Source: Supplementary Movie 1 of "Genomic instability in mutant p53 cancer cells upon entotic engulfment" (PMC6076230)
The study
The authors mix human cancer cells that differ in p53 status, label each population with a different fluorescent protein, and follow by live imaging how neighbouring cells interact and what becomes of them.

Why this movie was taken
It is part of the first description of mixed cultures of A431 cells, a human cancer line carrying the R273H mutant p53. Green cells express eGFP and carry a control CRISPR plasmid, so they keep mutant p53 (Ctr 273H). Red cells express mCherry and have p53 knocked out by CRISPR (KO 273H). The colours mark cell identity only; no nuclear or membrane marker is described for this movie. It is a single two-colour fluorescence panel of live cells in a glass-bottom dish. The methods give one image every 10 min for time-lapse experiments, begun 24 to 72 h after seeding; whether all 27 frames of this file keep that interval is not stated. No clock or scale bar is visible in the frames seen, and no drug treatment is mentioned.

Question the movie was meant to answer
How do green and red cells behave towards each other over time, and do their shapes, positions or contacts change?

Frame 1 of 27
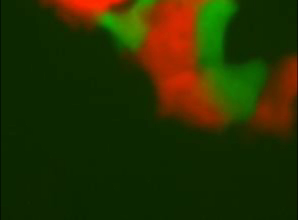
These are A431 cells, an epidermoid carcinoma line that grows as cohesive epithelial islands. In other work, its cells hold together through cadherin junctions linked to actomyosin, while cells at a free edge can extend protrusions onto bare substrate. R273H p53 has lost the DNA contact needed for normal p53 target control, yet it can alter transcription, adhesion and motility through other factors. The experiment asks whether neighbours that differ in this one protein behave differently when they touch: eGFP cells retain mutant p53, whereas mCherry cells lack p53. The fluorescent proteins report identity, not p53 activity or junctions.

At the start, the two populations are intermixed at the border of an island facing cell-free substrate. Knockout cells form a continuous column, flanked by elongated and wedge-shaped mutant-p53 cells pressed closely against them, with another knockout cell beyond. The cells look spread and attached; none is clearly rounded, dividing or enclosed by another. Where the two markers overlap, notably in the small wedge-shaped cell and along the lower contact, one cell probably lies partly over its neighbour, although out-of-focus light could produce the same mixing. One frame cannot show which cell is active; movement, overlap or engulfment must be judged from what follows.

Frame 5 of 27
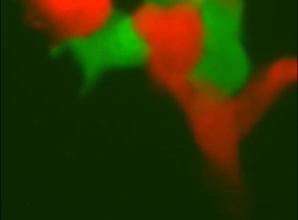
The island edge is remodelling while its cells stay attached, and both genotypes are motile. The leading knockout cell polarises outward: its broad front narrows into a long, tapering protrusion over free substrate, probably driven by actin assembly at the tip and contraction behind. It also makes a clearer contact with the slender knockout neighbour, below the compact mutant-p53 cells.

The upper knockout cell, now distinct within the former column, pulls in and briefly becomes compact and bright, probably because it thickens, before partly spreading again. Contraction fits this better than mitosis, since no clear division follows. As it draws in, the mutant-p53 cell beside it spreads between two knockout cells and sends thin projections onto the substrate.

Strong marker overlap appears between these two during the compaction, then resolves into a sharp border. This suggests temporary overriding, not engulfment. Who pushed whom remains unclear, and p53 status cannot yet be tied to either behaviour.

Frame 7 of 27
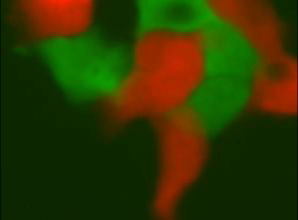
The island is rearranging by exchanging contacts. The central knockout cell broadens, then sends a new protrusion onto free substrate beneath the lower margin of the neighbouring mutant-p53 cell, probably through local actin assembly. That neighbour withdraws its thin projections and broadens too, while a gap opens along their upper border. Their contact shrinks to a lower corner, so this junction is partly peeling apart rather than leading to engulfment.

The leading knockout cell swings its tapered protrusion sideways and loses contact with the slender knockout cell, whose body shifts against the mutant-p53 pair. The pair now shows a dividing border, and with another mutant-p53 cell above, it cups the central knockout cell on two sides. This is still open, lateral contact. Overlap persists where the pair meets the leading cell, consistent with overriding.

A dim oval in the upper mutant-p53 cell still carries about a third of the surrounding eGFP, so it is a thin patch or a vacuole with cytoplasm above or below it. A second dark spot lies where the slender knockout cell meets another knockout cell coming down beside the pair, and is probably a narrow gap between them. Neither shows a labelled cell inside.

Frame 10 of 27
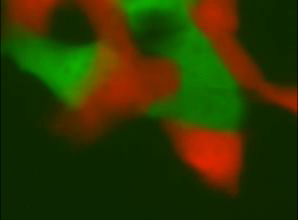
The knockout cells swap protrusion for retraction while the mutant-p53 cells reshape around them. The leading knockout cell swings its long protrusion under the mutant-p53 pair, then pulls it back into a bright, compact wedge. Actomyosin contraction, perhaps already preparing for division, probably drives this, with thickening raising the mCherry signal. Its contact with the lower mutant-p53 cell becomes broad and straight, and most of the overlap disappears, which argues against engulfment there.

The central knockout mass now looks like more than one cell. Its middle is brightest, as expected where cells overlap, and dimmer parts join it: an arm reaching up between two mutant-p53 cells, and a rounded lobe resting in a mutant-p53 concavity. These dimmer parts probably belong to other knockout cells pressed against the central one, although extensions of a single cell are possible. A thin mutant-p53 projection lies beneath the lobe, but this cup remains open. The central cell also regains a long, overlapping contact with the mutant-p53 cell on its far side, so the earlier peeling was temporary.

The outer knockout cell thins and detaches from the pair, and the narrow gap between it and the knockout cell above opens onto bare substrate.

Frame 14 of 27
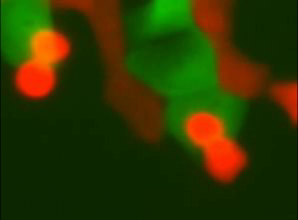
Two knockout cells enter mitosis and divide almost together. The leading cell rounds gradually, leaving a brief tail on the substrate, whereas the central cell goes from spread to spherical within one frame. Both then become paired, similar-sized lobes joined by a neck, which fits cytokinesis better than apoptotic blebbing. Cortical actomyosin tension and loosened substrate adhesion probably drive the rounding, and the thicker cell body raises mCherry signal without requiring more protein.

The central cell's rounding uncovers the dimmer knockout cell that had lain partly under it. This cell stays spread and lengthens beside the mutant-p53 pair, so rounding is not a general response of the island.

Rounding opens a wide gap beside the central cell, but each dividing cell stays against a mutant-p53 neighbour. After division, one daughter of each pair overlaps that neighbour while its sister lies over free substrate. The lower overlapping daughter is flanked by mutant-p53 cytoplasm on both sides. It may lie on top or be starting to be enclosed; this projection cannot tell.

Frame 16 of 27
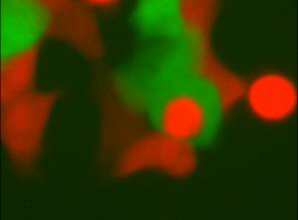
The two divisions now finish differently. Both daughters of the central knockout cell flatten onto substrate, first the outer sister and then the one that had overlapped the mutant-p53 cell. That overlap ends in a clean border, so it was temporary. In the lower pair, the free sister also spreads, curving into a crescent, but its sibling stays spherical and bright.

That round daughter sits in a deepening pocket of the lower mutant-p53 cell, whose cytoplasm flanks it and whose outer arm now reaches past it. The pocket still looks open toward the crescent sister, so complete engulfment is not shown. The daughter may stay round because it rests on its neighbour without substrate adhesion, or because it is being enclosed. In other work, mitotic rounding can promote entosis, a cell-in-cell invasion; this is a candidate here.

At the outer side, a separate knockout cell rounds into a larger sphere, probably entering mitosis, although detachment could look similar.

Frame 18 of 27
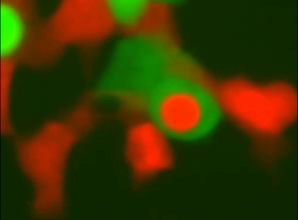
The lower mutant-p53 cell now appears to enclose the round knockout daughter. At first the pocket still opens toward the sister, and the daughter tapers into that opening. One frame later the taper is gone and a complete eGFP rim surrounds a smooth sphere, thinnest where the gap was. The sister meanwhile pulls into a compact block outside the rim, so the two daughters of one division have different fates.

The host's arm advancing around the daughter suggests active wrapping, probably actin-driven. Entosis, in which the inner cell drives its own entry through adhesion and actomyosin contraction, also remains possible. A closed rim strongly favours engulfment over resting on top, though a deep cup seen from above could look similar. The intact, bright sphere shows no sign of death yet.

The outer knockout cell's rounding was mitotic: it splits into two lobes that then begin to flatten. A mutant-p53 cell at the far side rounds and brightens, probably entering mitosis too.

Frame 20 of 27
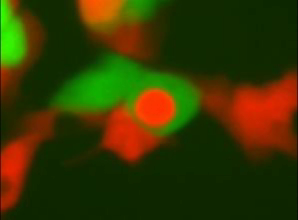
The knockout daughter stays ringed by its mutant-p53 host while the host changes shape, which strengthens the case for internalisation. eGFP surrounds the sphere on every side, thinnest where the sister presses, and host and cargo stay in register. Much of their displacement is shared by the whole field, so it is weak evidence that the host is carrying a load, and a cell stuck on top would move with it too. The daughter is briefly squeezed into an oval, about 1.2 times as long as wide, then rounds up again without shrinking, so it is still deformable and intact. Its bright mCherry does not prove health, because mCherry resists acid and can outlast early lysosomal attack.

Its sister stays outside, spreading into a polygon against the host and trailing a thin fibre on the substrate. The two daughters still differ in both substrate adhesion and enclosure, but which difference came first is not shown.

The rounded mutant-p53 cell at the far side was indeed mitotic: it splits into two, and its daughters remain unenclosed beside a knockout cell. Above, another knockout cell appears to round up with strong eGFP overlap. This may be stacking or a second engulfment; the view cuts it off.

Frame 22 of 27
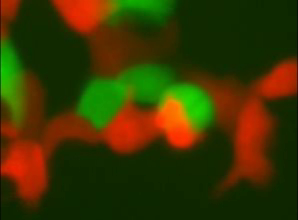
The mutant-p53 host rounds up and pushes its knockout cargo to one side, leaving the daughter partly exposed. One frame earlier a complete eGFP rim ringed the daughter. Now the host is compact and bright, and its footprint has shrunk by about a third while its total eGFP is unchanged, so it has thickened rather than made more protein. This is probably mitotic rounding. The daughter has become a lobed body about 1.7 times as long as wide, with one end overlapping the host and the other showing no eGFP over or around it.

Cortical tension could be squeezing the daughter from a pocket that never sealed, or the daughter could be crawling out. A host rim stretched too thin to see is also possible, so exposure does not prove escape. In another co-culture from this study an inner cell did leave its host and respread; here the daughter keeps contact with the host and has not flattened. Its strong mCherry shows no obvious loss of contents, but viability is unproven.

The neighbouring mutant-p53 cell rounds and brightens, then two dimmer bodies with the same combined eGFP flank its former position, as expected of a completed division.

Above, the overlapping knockout cell separates with little marker overlap, favouring stacking over a second engulfment.

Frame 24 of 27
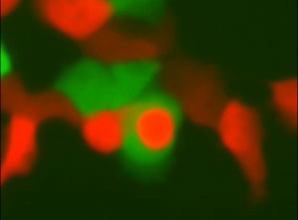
The knockout daughter is again ringed by mutant-p53 cytoplasm, so its exposure was brief. The host first takes the form of two eGFP bodies, a bright one above and one ringing the sphere, which resembles cytokinesis. eGFP then spreads widely around the sphere, as expected of a cell flattening after mitosis, and no clear furrow remains.

The host's total eGFP stays almost the same from before rounding to now. A division in which one daughter moved off without the cargo should have taken about half of it. The host may therefore be failing to divide around its load, although both daughters could still flank the sphere, or the cargo may simply have pinched a rounded host. In another pair from this study, a loaded host also rounded, pushed its cargo to its edge and then respread as one cell, which the authors describe as a disrupted division. The knockout cell stays round, smooth and bright while its host reshapes, so it shows no fragmentation, but its viability is untested.

The knockout sister beside it contracts from a spread spindle into a compact, bright body against the host. This could be mitotic entry or loss of substrate adhesion; it is not enclosed. The neighbouring mutant-p53 daughters spread into a broad, closely joined pair.

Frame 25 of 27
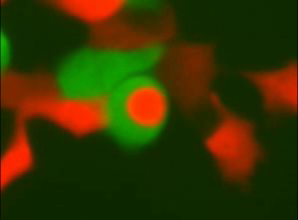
The knockout daughter now sits in one clearly bounded mutant-p53 host, making this the clearest cell-in-cell arrangement so far. The host draws its diffuse eGFP into a smooth oval, and a thin dark seam separates it from the mutant-p53 pair above. No furrow crosses the oval. It holds about as much eGFP as the host did before rounding, and roughly 1.6 times the average of the two neighbouring daughters. A single, undivided host is therefore the best reading, and if its rounding was mitotic, cytokinesis probably failed or regressed around the cargo. Without a nuclear marker, two nuclei in the host cannot be confirmed.

The daughter lies off-centre, with most host cytoplasm in a thick crescent on one side and a thin rim on the other. That fits cargo in a large vacuole displacing the host's contents, although no membrane marker proves that it is sealed. The sphere keeps its size, smooth outline and strong mCherry, so digestion is not evident.

Its sister flattens again without dividing and appears to extend an arm toward a knockout neighbour, so its compaction was temporary contraction, not mitosis. It only slightly overlaps the host's edge. The outer knockout cell retracts its long tail into a polygon, remaining motile and unenclosed.

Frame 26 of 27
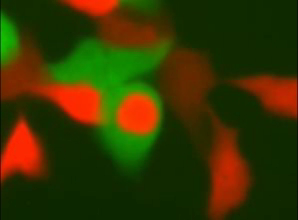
The mutant-p53 host spreads and polarises while still holding the knockout daughter, so containing a whole cell does not stop it from protruding. Its smooth oval becomes a teardrop with a dim, tapering front over free substrate, probably driven by actin assembly. The daughter shifts within it, and most of the host's cytoplasm now lies toward that front. The eGFP rim persists, and the sphere has not shrunk or fragmented, so there is still no sign of digestion. Its mCherry is too bright for this display to reveal a modest loss, and sealing and viability remain unproven. The host also regains broad contact with the mutant-p53 pair above, which flattens into angular shapes.

The sister gathers into a thicker wedge pressed against the host, with overlap only along their border, so it stays outside. The bridge to its knockout neighbour has broken: that cell retracts its arm to a short point. The outer knockout cell elongates again over substrate. Free knockout cells thus keep crawling, while their enclosed relative stays round.

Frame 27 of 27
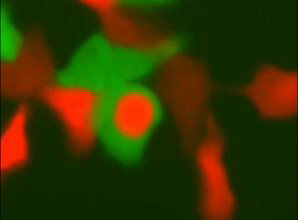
The mutant-p53 host still holds the knockout daughter as the movie ends, while both host and cargo keep changing shape. The host's tapering front draws back and blunts, and its cytoplasm widens on the side facing the sister, so the polarised protrusion was short-lived. The daughter becomes slightly oval, probably deformed by the host, but remains smooth and strongly mCherry-positive. Digestion is therefore still not evident, and its final fate is unknown.

The sister pushes a thin, dimmer lobe over the substrate alongside the host, probably by actin assembly, and overlaps it only at their border. A distant knockout cell pulls into a polygon, leaving a fine thread toward its knockout neighbour, probably a retraction fibre.

Overall, mutant-p53 and knockout cells both move and divide, but the one persistent cell-in-cell arrangement has a mutant-p53 host and a knockout cell inside. That direction fits a p53-dependent difference, but one event cannot establish it or separate host wrapping from entosis.

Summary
A431 cells at an island edge kept exchanging contacts while staying motile. The frame interval is not stated. Two companion movies described in hours fit roughly 45 min per frame, and here cells go from a mitotic sphere to spread daughters within one or two frames, so 10 min looks too short. If 45 min applies, the movie spans about 20 h; order is given in frames.

In frames 1–10, mutant-p53 and knockout cells protruded, retracted and sometimes overlapped without lasting enclosure. By frame 14, two knockout cells had rounded and divided. Three of the four daughters flattened onto substrate, while the fourth stayed round in a pocket of a mutant-p53 neighbour. At frame 18, an eGFP rim closed around it.

The host kept its cargo while reshaping, then rounded at frame 22, when the daughter was squeezed to one side and partly exposed. The host looked two-bodied at frame 23, but by frame 25 it was one bounded cell with undiminished eGFP around a smooth, mCherry-bright sphere, and stayed so to frame 27. Host wrapping and entosis, driven by the inner cell, both remain possible.

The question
The movie answers this partly. Behaviour, position and contacts clearly change: both genotypes crawl, divide and remodel their borders, and a mutant-p53 cell then appears to enclose a knockout daughter (frames 16–18) and holds it at the end (frames 24–27). The host becomes an eGFP ring with its cytoplasm displaced to one side, while the knockout cell stays nearly spherical.

The direction fits later A431 co-cultures, in which mutant-p53 cells were more often the host and oriented their Golgi toward the engulfed cell, favouring engulfment, although RhoA could also promote entosis in these cells [PMC12218370]. This movie alone has one persistent event and no same-genotype control. No membrane marker proves sealing, frame 22 leaves continuity uncertain, and the daughter's death or survival is not shown. Most mixed contacts never led to enclosure.

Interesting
1. The enclosed cell was a newly divided daughter that had not respread, while its sister reached substrate and escaped. Failed re-adhesion after mitosis may create a window for enclosure; in Cdc42-depleted epithelial cells, inner cells likewise entered during or shortly after mitosis [PMC5505699]. I am confident in the sequence, but not in the cause. Test by tracking many divisions, varying substrate adhesion, and inhibiting ROCK separately in each population.

2. The host rounded while loaded, but no half of its eGFP left: its total was steady from frame 21 to 24 and about 10% higher at frame 25. It probably failed to divide around its cargo, as in a companion movie where a loaded host rounded and respread as one cell. My confidence is moderate that one host remained, but low that it had been in mitosis. Test with H2B and membrane markers, z-stacks and shorter intervals.

3. The inner cell kept its size and strong mCherry for nine frames after the rim closed. It could be alive, or dead with acid-resistant mCherry persisting, and the saturated display would hide modest dimming. I am confident in the persistence, but not in viability. Test with a pH-sensitive reporter, LC3 and LAMP1 markers, a caspase sensor and longer imaging.

